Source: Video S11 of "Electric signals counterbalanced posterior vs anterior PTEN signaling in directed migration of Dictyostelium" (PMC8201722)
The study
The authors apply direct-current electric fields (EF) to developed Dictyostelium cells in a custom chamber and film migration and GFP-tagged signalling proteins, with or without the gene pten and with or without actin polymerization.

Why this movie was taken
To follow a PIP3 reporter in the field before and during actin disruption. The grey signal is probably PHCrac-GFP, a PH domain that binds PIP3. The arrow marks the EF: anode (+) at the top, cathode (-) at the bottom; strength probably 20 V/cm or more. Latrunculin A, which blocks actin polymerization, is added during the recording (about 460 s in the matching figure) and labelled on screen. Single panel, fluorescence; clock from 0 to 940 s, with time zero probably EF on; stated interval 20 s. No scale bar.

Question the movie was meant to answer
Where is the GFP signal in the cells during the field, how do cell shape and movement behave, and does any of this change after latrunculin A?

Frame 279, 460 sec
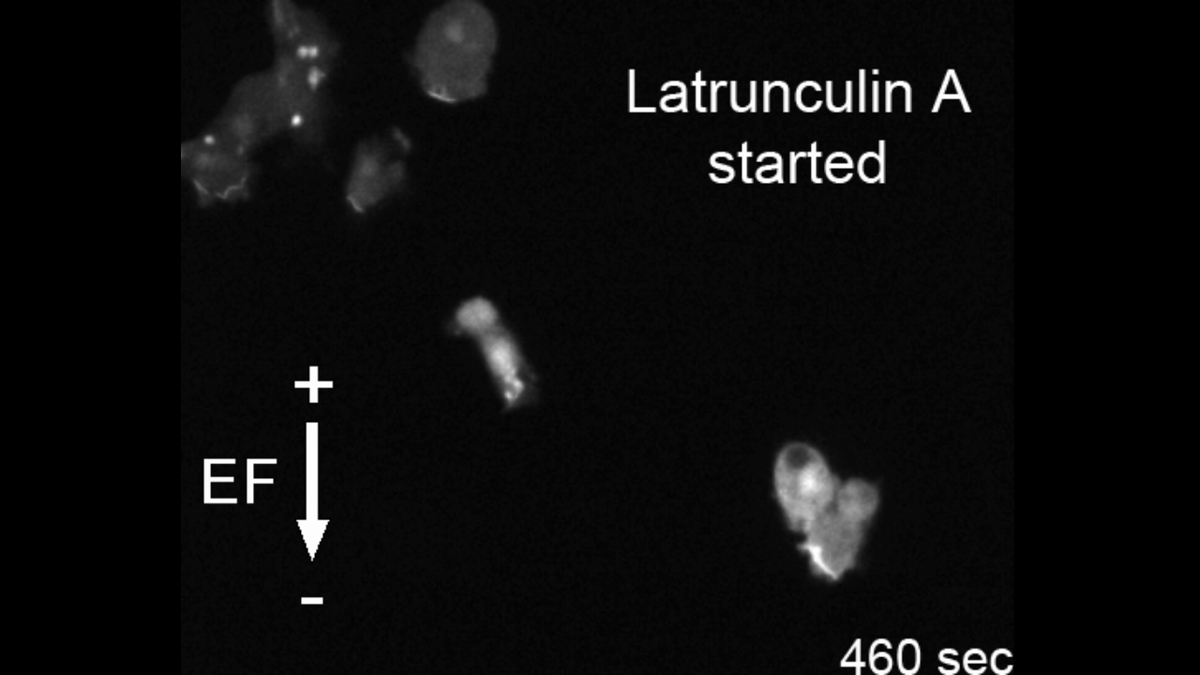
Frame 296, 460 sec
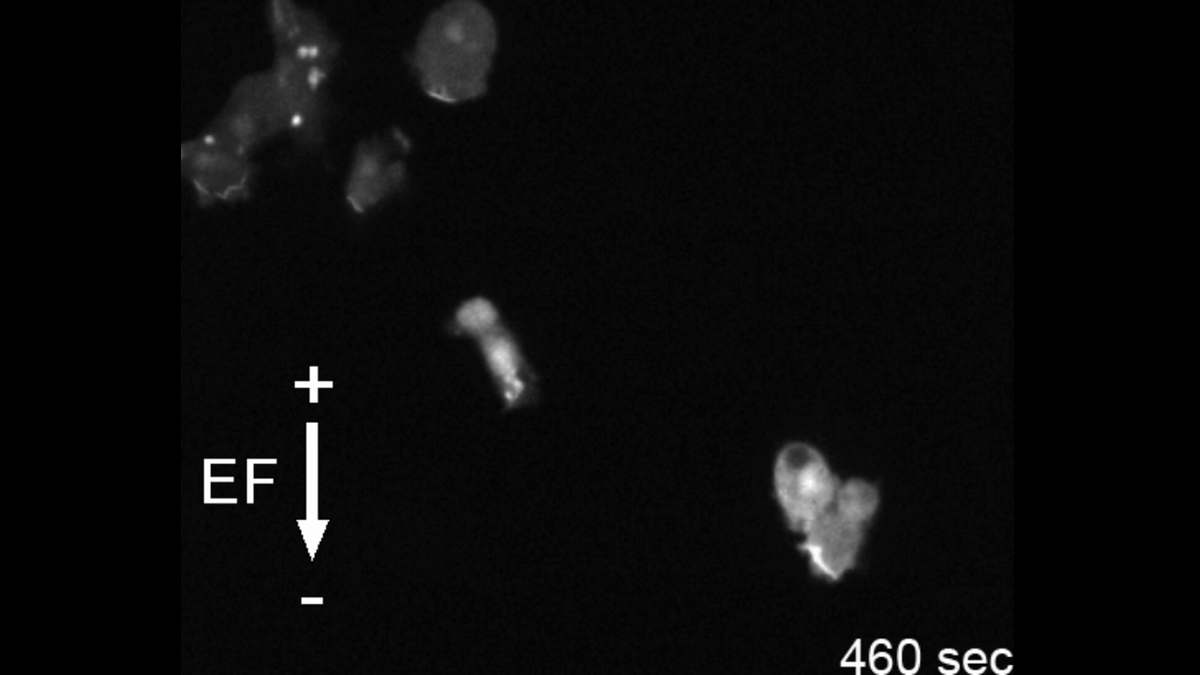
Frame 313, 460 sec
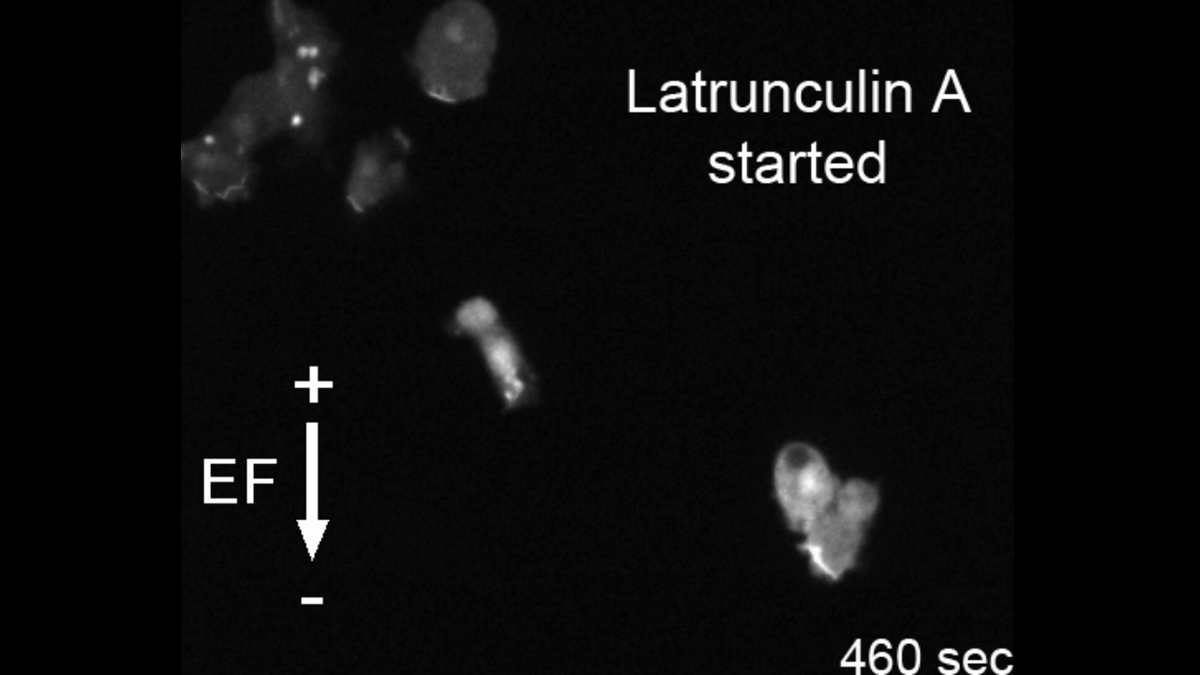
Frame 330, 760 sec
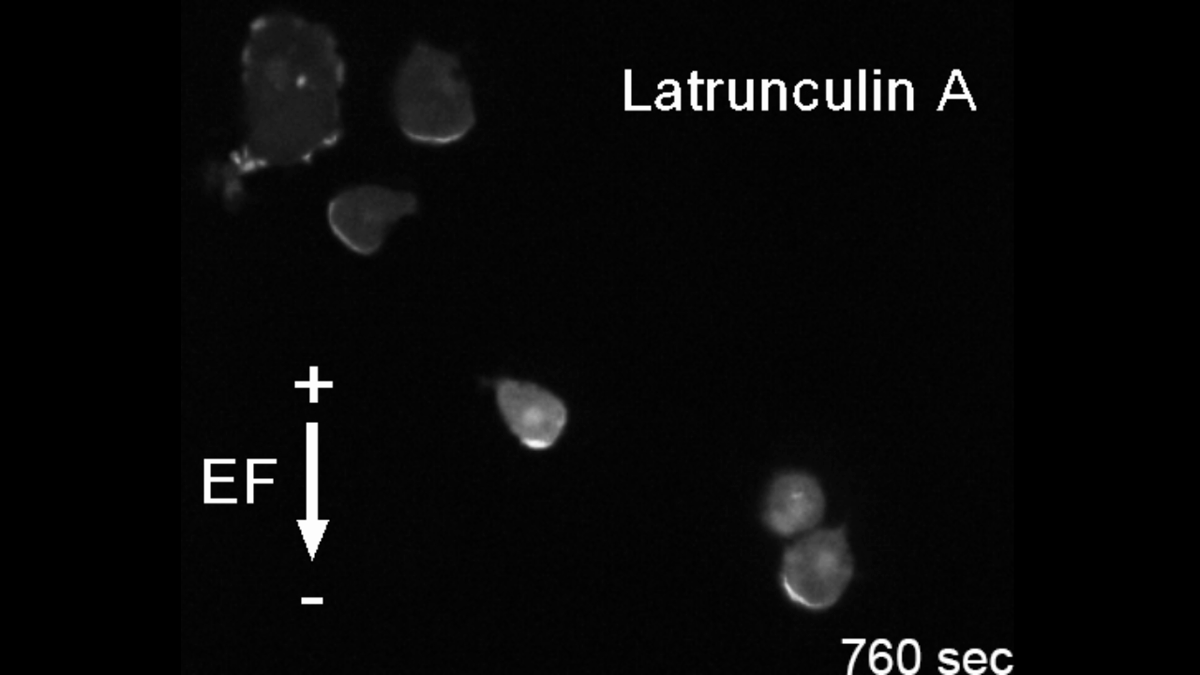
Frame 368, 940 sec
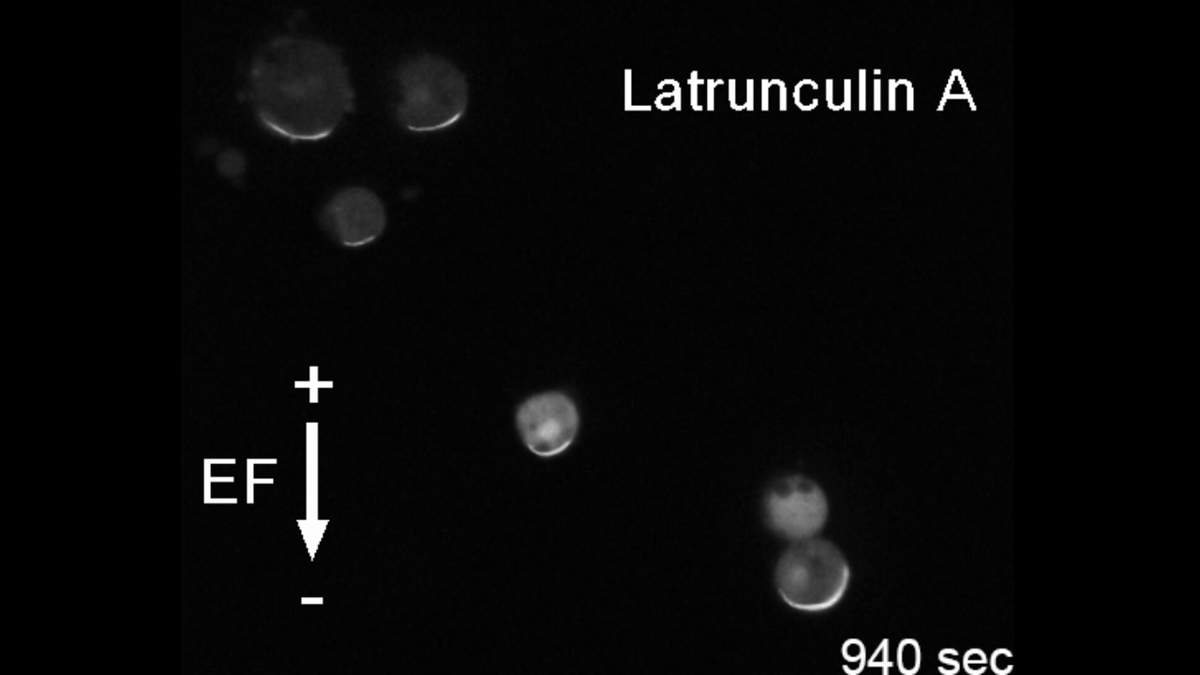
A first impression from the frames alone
Many PIP3 patches around one large cell resolve into a single cathodal crescent without protrusion. Seen: at 760 s this cell carries several patches around its margin; by 840 s reporter is concentrated at one cathodal corner, and it ends with one cathodal crescent after nearly losing it at 880 s. It is clearly larger than the others. Inference: patches may compete until one wins, with the field choosing the site, and a large perimeter may hold several for longer. Alternatively the early patches are stalled macropinocytic cups that disappear as actin is lost.

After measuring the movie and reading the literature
Large cell's scattered signal patches become one crescent
As an actin-blocking drug takes effect in an electric field, one unusually large amoeba (1 of 6 cells measured) goes from about six to eight bright signalling patches around its edge to a single crescent facing the negative electrode; four smaller cells mostly have one crescent already and one has none.

What cannot be tested comes first: there is no field-off or reversed-field control, actin marker, dye, z-stack or second large cell in latrunculin. The cause of this event is therefore undecided.

What is seen is sound. In 1 of 6 measured cells, a large dim one near the anode, reporter patches around the margin fall from 8 (5-6 once a departing fragment is trimmed away) at 760 s to 5, 3, 4, 3, then 1 at 860 s, with 1-2 afterwards. The decline holds at five thresholds, though late counts range 0-3. Polarity rises from 0.37 to 0.98 and points at the cathode from 860 s. Four smaller cells mostly show one crescent throughout and one shows none.

Two descriptions need correcting. The cell is not still while patches are plural: its outline is ragged and shrinking until 840 s. And the near-loss at 880 s is neither complete nor private: 4 of 5 cells with crescents dip in that image, one rises, and a similar shared dip occurs at 800 s. Sharpness proxies do not show defocus at 880 s, so the common cause is unknown.

My preferred reading is that leftover actin-based cups, ruffles and corners hold several PIP3 domains until actin is gone. It rests on bright spots already present in this cell before the drug and absent from C2 and C3 where measured, and on the timing: three patches become one as the cell rounds, at the time the Figure S1 legend gives for full actin loss. Timing is an association only. Curvature gives no clean support: the link fails at 760 s and also occurs after rounding and in cells with single crescents.

Competition steered by the field remains open. The summed signal first falls but recovers to 243 by 940 s, near the 270 of 780 s, and 20 s spacing cannot separate sliding, fusion and new nucleation. Size alone fits poorly: scaling from C2 predicts about two patches.

The source paper shows part of this cell in Figure S1 and apparently its end state in Figure 5c, describing only sustained anterior signal. Figures 6 and 7 cover pseudopods and F-actin without latrunculin. The two pten-null movies show an even rim and no drug, so repetition is not testable.

The nearest paper opened, Veltman 2016, already reports larger, fewer PIP3 patches in latrunculin without a field; giant cells with several waves and cathodal bias are also published. What is left is one cell in which both are followed together.

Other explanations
1. Competition with the field choosing the winner, about 25%. For: polarity rises, survivor is cathodal in 1 of 1 cell, and summed edge excess at 940 s in the single crescent (243) is close to the multi-patch value at 780 s (270), so signal could have been gathered. Against: excess first drops to 154 at 860 s, and the dominant patch at 840 s is at 48 deg while the 860 s crescent is at 1 deg; sliding, fusion and new nucleation are not told apart. The test needed, field off or reversed, is not in the files.

2. Perimeter alone, about 10%. For: only the largest of 6 cells is plural. Against: scaling from C2 (one patch, 307-309 px) predicts about 2 patches; 5-8 are seen at 447-585 px. The same cell at 348-368 px later holds one. With one cell, size is not separable from activity or drug progress.

3. Imaging cause of the many-to-one change, under 5%: counts use each cell's own cytosol and survive five thresholds. The 880 s dip is different: 4 of 5 cells dip together, so a shared technical or physiological cause is as good a reading as an autonomous flicker.

4. Overlapping cells, about 5% after 760 s: two nuclear-like glows at 920 s fit a binucleate cell; before 460 s the object touches neighbours and the image edge.

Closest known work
Nearest: PMC5154761 (opened, passages; Veltman 2016). Same: latrunculin keeps PIP3 patches but makes them larger and fewer. Differs: vegetative cells, no field, populations at 15 min. Left as new: the change followed in one large cell under a field, ending cathodal.

PMC8942472 (opened, passages; 2022): giant cells carry several PIP3/actin waves, single differentiated cells usually one; a field biases activity to the cathode side. No latrunculin found in the passages returned.

PMC11079865 (opened, passages; 2024): modelling where larger cells gain secondary PIP3 waves; cites curvature pinning without F-actin. No field found in the passages returned.

PMC8201722 (source): cathodal PIP3 crescent persists in latrunculin.

PMC6432713 (opened, passages): cites PIP3/Ras asymmetry without actin or external asymmetry; no patch counts in passages returned.

PMC12824319, PMC3199247: search results only, not opened.

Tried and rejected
Withdrawn: that the 880 s dip is special to the large cell or proves re-formation at the same pole; 4 of 5 cells dip and a weak patch remains. Withdrawn: falling summed signal as evidence against competition; it returns to 243 by 940 s. Downgraded: curvature, which is not specific. Rejected: perimeter alone. Corrected: fragment in the 760 s mask; merged pair split by watershed. In a check the C3 rows at frames 224-232 picked the large cell by mistake and are ignored. Absolute intensities were not compared across the 460-760 s cut because the display scale changes (large-cell cytosol 45 to 30). Searches found no direct report; they cover only titles and abstracts of open papers.

